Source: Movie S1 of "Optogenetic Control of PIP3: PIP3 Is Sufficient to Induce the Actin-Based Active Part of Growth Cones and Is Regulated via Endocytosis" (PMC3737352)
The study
The authors build a blue-light switch for the lipid kinase PI3K, which makes the signalling lipid PIP3, and use it with fluorescent reporters to study PIP3 in cultured cells, mainly developing mouse hippocampal neurons.

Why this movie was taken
It is part of the basic testing of the switch, in a HEK293 cell expressing plasmid #3. The switch has two parts: CIBN carrying a membrane-targeting CAAX motif, and CRY2 PHR fused to the iSH domain that binds the endogenous PI3K catalytic subunit; blue light is meant to make the two parts bind. The only signal shown (greyscale) is AktPH-mCherry, a PIP3-binding domain whose position in the cell is used to report PIP3. The whole cell receives one pulse of a 442-nm laser (3%) at 0, 15 and 30 min. Single panel; one image every 10 s; printed clock (min:s) from -00:50 to 39:30. A white dot and '442nm 3' label appear in the last frame; their exact timing rule is not stated. No scale bar is given.

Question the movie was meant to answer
How is the AktPH-mCherry signal distributed in the cell over time, before and after each light pulse?

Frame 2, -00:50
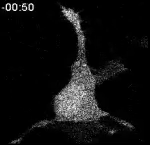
This HEK293 cell carries a PI3K switch that is still off, and its AktPH-mCherry sits mostly free in the cell interior. In the dark, the CIBN-CAAX half should be anchored in the plasma membrane while CRY2 PHR-iSH stays in the cytosol, holding the cell's own p110 catalytic subunit away from its lipid substrate. Blue light should make CRY2 bind CIBN, bringing the kinase to the membrane to phosphorylate PIP2 into PIP3. PTEN and 5-phosphatases normally remove PIP3, and CRY2 reverts in the dark over minutes, so each pulse should give a transient rise. Three pulses therefore test both reversibility and repeatability.

AktPH binds PIP3 (and PI(3,4)P2), so its movement from cytosol to membrane reports the lipid, while its total amount need not change. Fifty seconds before the first pulse, the reporter fills the cell body with a grainy signal and no continuous bright rim, which argues for low PIP3 and little dark activity of the switch. A large oval, probably the nucleus, is already about 1.4–1.5 times brighter than the cytosol around it, so a nuclear reporter pool exists before any light. The long process ends in a brighter tip bearing fine filopodia-like spikes; this could be local basal PIP3, or simply a thicker volume of cytosol. Fainter sheets beside and below the body are probably thin lamellae, though weakly expressing neighbours are possible.

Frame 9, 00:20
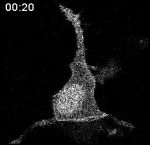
The first light pulse has switched PI3K on, and PIP3 is building up in the plasma membrane within 20 s. AktPH-mCherry keeps its diffuse pattern up to 00:00, then leaves the cytosol: at 00:10 about half of the eventual change has happened, and by 00:20 it is nearly complete. The reporter now lines the base and flank as a thin rim while the cytosol next to it has lost roughly 40% of its signal. Loss from one compartment and gain in the other argue for translocation rather than membrane folding. This speed fits CRY2 joining membrane-anchored CIBN in under 10 s, as measured in another cell line (PMC5309899), and p110 then acting on PIP2 already in the membrane.

The nuclear oval keeps its brightness and so stands out more sharply. PIP3 at the surface captures cytosolic reporter by diffusion, whereas nuclear reporter must first exit through the pores, which probably explains its delay.

The process tip does not brighten, so no strong local PIP3 rise shows there; in such thin parts, membrane and cytosol are hard to separate.

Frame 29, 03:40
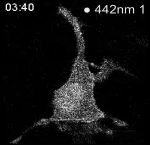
PIP3 made by the first pulse is already being cleared, and AktPH-mCherry is returning to the cytosol. The cytosol is emptiest between about 00:30 and 01:10 and then refills gradually; the contrast between nucleus and cytosol has fallen halfway back by roughly 03:00. At 03:40 a thin rim still follows both base and flank beside the partly refilled cytosol, so PIP3 is falling but not gone. The nucleus has also lost about 15% of its signal, as expected if a slow nuclear pool drains through the pores, although some bleaching is possible. That efflux could refill the cytosol by itself, so the rim is the better sign of remaining lipid. In other work CRY2–CIBN pairs come apart over about 5 min (PMC5309899), so declining kinase supply and PTEN and 5-phosphatase activity probably act together.

The sheet beside the body extends outward from about 01:40 and forms a bright, curved edge at 02:10–03:10, which thins to a faint strand by 03:40. This could be a PIP3–Rac-driven ruffle, but folded membrane would also look bright. The sheet below the base also starts to brighten after about 03:00.

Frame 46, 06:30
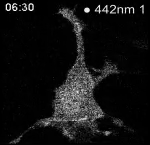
The cell is completing its recovery from the first pulse, and most of its PIP3 is probably gone. The nuclear oval, still clear at 04:10, fades steadily until the contrast between nucleus and cytosol is back to its pre-pulse level at about 06:00; the nucleus remains roughly 1.5 times brighter, as it was before light. This suggests that reporter released from the membrane, with slow exchange through the nuclear pores, has restored the resting balance. Both compartments are dimmer than before the pulse, by about a quarter, which could reflect spreading of the cell, some bleaching, or reporter still held on membranes elsewhere. The timing fits CRY2–CIBN pairs separating over minutes while phosphatases clear the lipid.

The rim along the flank is reduced to brief, patchy segments, but the line at the base persists. It may hold residual PIP3, or be a fold or contact where two membranes overlap.

The margins become more active as PIP3 falls. The sheet below the base grows much brighter than at 03:00 and forms a bright edge around 06:00 that is more diffuse by 06:30; the process tip broadens, and the side sheet's long strand thins to a hair. The new edge could be a ruffle, either lingering Rac–actin activity or ordinary motility.

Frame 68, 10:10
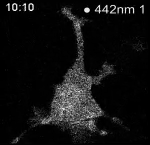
The cell has settled back to a low-PIP3 state and holds it in the dark, with no sign that the switch reactivates before the second pulse. AktPH-mCherry stays spread through the body from 06:30 to 10:10, and no continuous rim returns along the flank. Phosphatases are probably keeping up with whatever PI3K activity remains. The nuclear region stays about 1.4 times brighter than the cytosol, close to its value before light.

The main change is at the margin: the sheet below the base keeps brightening to about three times its pre-pulse level near 08:40, then starts to dim. A lamella advancing or thickening there minutes after PIP3 has fallen could be a delayed Rac–actin effect, but the timing of one event cannot show it, and the sheet may belong to a neighbour.

The line at the base weakens by 07:10, and from about 07:30 a narrow dark cleft opens along part of it, with signal on both sides. This makes a contact or fold between two membranes more likely than a patch of residual PIP3.

The body's basal corner swells by 07:50 and a faint fan spreads from it from 08:20, while side spikes form near the process tip by 09:30. Such protrusion does not seem to need high global PIP3, though weak local PIP3 could escape detection.

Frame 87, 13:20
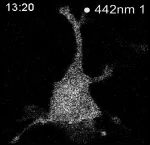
The cell remains in its low-PIP3 state, giving a steady baseline less than two minutes before the second pulse. AktPH-mCherry stays spread through cytosol and nucleus, with no lasting rim along the flanks, so any PIP3 still being made is probably matched by phosphatase activity. The body interior also brightens again: cytosol has climbed back to about its pre-pulse level by 13:20 and the nucleus part of the way, so the earlier dimming was not just bleaching. Late release of reporter from membrane, or thickening of the body as its margins draw in, could each explain this. Most CRY2 has probably reverted by now, as its dark decay in other work takes minutes, but this reporter cannot show that directly.

The edges keep remodelling without a detectable PIP3 rise. The side sheet loses its broad base from 11:10 and becomes a thin stalk by 12:20. It stays joined to a pointed corner of the body, which favours it being part of this cell. The sheet below the base dims, the spikes near the process tip give way to a faint, upright branch by 13:20, and the basal fan changes shape. Low Rac drive could favour retraction, but ordinary actin turnover would suffice.

The cleft at the base narrows after 10:40 and is gone by 11:50, leaving the line, again suggesting a shifting fold or contact.

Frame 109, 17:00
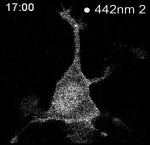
The second light pulse has switched PI3K back on, so the switch can be used again and the cell still has PIP2 to convert. AktPH-mCherry is spread through the body at 14:30, the nucleus only slightly brighter. By 15:10, about 10 s after the pulse, the cytosol beside and below the nucleus has dimmed by nearly a third and the line at the base has sharpened. By about 15:30 the change is complete and a thin rim also follows the flanks, while the nuclear pool again lags behind and stands out as an oval. The rim and paler cytosol persist at 17:00, so PIP3 is still raised two minutes on. The cytosol empties by about the same fraction as after the first pulse, a little over 40%, so the response shows no clear sign of weakening.

The basal line keeps its brightness while the cytosol feeding it empties, so it probably includes PIP3-bearing membrane even if a fold or contact shapes it.

At 17:00 the process tip bears fine spikes and the sheet below the base is brighter. PIP3–Rac signalling could contribute, but similar remodelling occurred in the dark, and the basal fan had already reshaped by 14:00.

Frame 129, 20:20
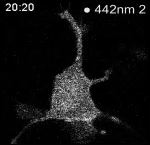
The cell is switching off its second PIP3 response, and AktPH-mCherry is returning to the cytosol. At 17:30 the cytosol between the nucleus and flank is still dark and bordered by a thin rim. It refills gradually over the next minutes while the nuclear oval fades, until by 20:20 roughly three-quarters of the change has reversed: the oval is still faintly brighter and a weak flank rim remains. About five minutes after the pulse, recovery has followed roughly the same course as the first, so phosphatases still clear PIP3 efficiently as CRY2–CIBN pairs presumably come apart.

The basal line stays strong as the cytosol refills, consistent with a fold or contact adding to any PIP3 signal there. The basal corner beside it brightens at 17:30 and stays fairly bright, perhaps because membrane there lies flat to the view or the cytoplasm is thicker.

By 20:20 the body has a squarer shoulder and a narrower neck into the process. This could reflect shifting cortical tension, but no link to PIP3 is shown.

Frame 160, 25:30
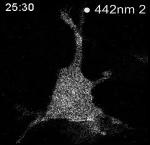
The cell has finished clearing its second pulse of PIP3 and is back at a low-PIP3 baseline, so the response is reversible twice over. The last pale patch of cytosol, between the nucleus and the basal corner, is still visible at 21:10 and has filled by 22:00, about seven minutes after the pulse. AktPH-mCherry then stays nearly even across cytosol and nucleus, with no continuous flank rim, which suggests phosphatases again outpace whatever PI3K activity remains. The basal line dims around 23:00 but never disappears, consistent with a fold or contact contributing to it.

The margins keep remodelling after the rim has gone. A faint lamella spreads beside the basal corner from about 22:10 and has doubled the signal there by 23:30; by 25:30 a brighter arm runs from that corner outward. A faint second branch rises beside the process tip from about 21:50 and lengthens, while the thin sheet on the opposite basal side fades. Delayed Rac–actin effects of the pulse are possible, but similar changes before it make ordinary motility sufficient.

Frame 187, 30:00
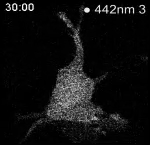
The cell holds its low-PIP3 state up to the third pulse, so about eight minutes after the last pale cytosol refilled there is still no sign of dark reactivation. AktPH-mCherry stays nearly even across cytosol and nucleus through 30:00, with no continuous flank rim. Slight differences between the cytosol near the basal corner and the nucleus at 30:00 lie within the frame-to-frame variation of the preceding minute, so the response has not yet begun in this frame, just as at 00:00 and 15:00.

The basal line becomes patchy and is barely visible at 29:20, so it is not a permanent structure, consistent with a shifting fold or contact.

The basal corner rounds into a lobe from about 26:10, separated from the line by a short dark slit. The side stalk loses its swollen tip by 28:30 and tapers, while the bright arm below the basal corner fades by 27:40. The patch beyond that corner persists and is widest near 29:00. Retraction and spreading therefore coexist at low global PIP3, as ordinary actin turnover would allow.

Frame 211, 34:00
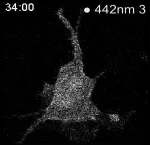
The third light pulse has switched PI3K on again, so the cell still has PIP2 to convert, and PIP3 is already declining four minutes later. AktPH-mCherry starts to leave the cytosol at 30:10 and the loss is complete by about 30:20, lining the base strongly and the flanks with a thin, patchy rim, while the nuclear oval stands out. The cytosol stays pale for longer than two minutes, to about 32:30, and refills clearly from about 33:00. By 34:00 the nucleus is only modestly brighter and a weak rim remains, so phosphatases are probably outpacing the fading kinase supply, much as before.

The flank opposite the side stalk swells at about 31:20 and buds out from 31:30; by 31:50 it bears a bright, rounded protrusion, which widens, dims inside by 33:20 and becomes ragged by 34:00. At 32:20–33:00 the patch beyond the basal corner also sends out an arm with a brighter tip, which then fades. Either could be a PIP3–Rac-driven ruffle, and the flank one also a pressure-driven bleb. The side sheet extended at a similar delay after the first pulse, so the timing is suggestive, but nothing comparable was noted within two minutes of the second.

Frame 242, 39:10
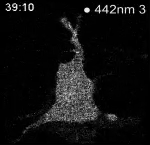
The cell has cleared the third pulse of PIP3 and returned to its low-PIP3 baseline, so the switch has worked reversibly three times. AktPH-mCherry is still a little stronger in the nucleus at 34:00–34:50. The two pools reach their pre-pulse balance at about 35:30–36:40, some 5–7 min after the pulse and much as before. By 39:10 the body is almost uniform, without a continuous flank rim. Phosphatases have probably outpaced residual PI3K as CRY2 reverts, while slow nuclear exchange finishes the levelling. The basal line stays patchy to 38:20, then largely blends in, again suggesting a changeable fold or contact.

The flank protrusion does not outlast the response for long: it thins to a faint fan by 34:50 and is nearly lost by 36:00. A separate small knob buds from the same flank nearer the process at about 35:30–36:00, turns into spikes by 37:10–37:30, and is reduced to little or nothing by 39:10, so this edge keeps protruding after global PIP3 has fallen. The slow, ragged breakup of the first protrusion favours an actin-based ruffle over a simple bleb. Falling PIP3–Rac drive could explain its loss, but one coincidence cannot show it. The side stalk also fades and the process tip retracts slightly, within the range of ordinary motility.

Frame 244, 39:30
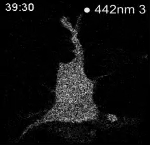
The cell ends the movie at its low-PIP3 baseline, about nine and a half minutes after the third pulse. AktPH-mCherry stays evenly mixed through cytosol and nucleus over these 20 s, with no flank rim and no pale cytosol. The displayed 442-nm mark has been on since 30:00 and only counts the pulses given, so no new activation is expected, and none is seen. The base edge looks slightly stronger at 39:30, but this is within frame-to-frame noise.

The side stalk has not vanished: a hair-thin filament still runs from the flank's corner, clearer at 39:30, probably a filopodium or a retraction fibre left by the old sheet.

Across the movie, the cell repeatedly made and cleared PIP3. Each response began within 10 s, was nearly complete by 20–30 s, fell by half in about 2.5–3.5 min and was over in about 5–7 min, as expected if light sets kinase recruitment while phosphatases and CRY2 reversion end it. The reporter cannot separate those two off-steps, and without a dark or kinase-free control, edge remodelling cannot be assigned to PIP3.

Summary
The switch lets light decide when the cell's own PI3K reaches its substrate. In the dark, CRY2 PHR-iSH should keep p110 in the cytosol. Blue light should bind it to CIBN-CAAX at the plasma membrane, where PIP2 becomes PIP3. AktPH-mCherry follows by leaving the cytosol for the membrane.

Before the first pulse the reporter filled the cell body without a rim, indicating low PIP3, and was about 1.5 times brighter in the nucleus. After the 0-min pulse the cytosol began to empty by 00:10 and a thin rim lined the base and flank by 00:20. The cytosol then refilled, halfway by about 03:00 and back to its resting balance with the nucleus by about 06:00. The 15-min pulse repeated this: the cytosol was paler by 15:10, still so at 17:00, and fully refilled by about 22:00. The 30-min pulse emptied it from 30:10, and the balance returned by about 35:30–36:40. The three responses were similar in size.

Recovery presumably combines CRY2 reversion (about 5 min in another cell line, PMC5309899) with PTEN and 5-phosphatase activity, which the reporter cannot separate. 5-phosphatases turn PIP3 into PI(3,4)P2 (PMC7136497), which AktPH also binds. The cell edges remodelled throughout, including at low PIP3.

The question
AktPH-mCherry is diffuse in cytosol and nucleus before each pulse (-00:50, 14:30, 29:20–30:00). Within 10 s of each pulse it starts to leave the cytosol, and within 20–30 s it lines the base and, more thinly, the flanks, while the nuclear pool lags (00:20, 15:10–17:00, 30:20). It then returns to its resting distribution over about 5–7 minutes (06:00, 22:00, 36:40) and stays there to 39:30. The movie answers clearly that redistribution is rapid, reversible and repeatable in this cell. It answers only partly how much and where PIP3 forms: the rim is thin, processes mix membrane with cytosol, and no membrane marker or kinase-free control is shown.

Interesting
1. The nuclear reporter pool lags: an oval, probably the nucleus, stays bright as the cytosol empties, then loses about a quarter of its signal over the first seven minutes and partly regains it by 15:00. Slow pore exchange could delay apparent recovery and distort PIP3 kinetics. I am fairly confident of the lag, less of its cause. A nuclear stain, photobleaching of the nucleus and a reporter with a nuclear export signal would test it.

2. Protrusions followed some responses: the side sheet extended at 01:40–03:10, the sheet below the base roughly tripled its signal between 03:00 and 08:40, and a flank protrusion grew from 31:30 and broke up by 36:00. They could be PIP3–Rac ruffles, but I have low confidence, since they differ from pulse to pulse and edges also move at low PIP3. Many cells with a Rac or actin reporter, PI3K inhibition and an iSH-deleted switch would test it.

3. The basal line keeps its brightness, or gains a little, while the neighbouring cytosol empties; it outlasts the flank rim and opens into a cleft from about 07:30 to 11:10. It may be a fold or cell contact that also carries PIP3; confidence is moderate. A general membrane marker with z-stacks, plus a PIP3-blind AktPH mutant, would separate geometry from lipid.

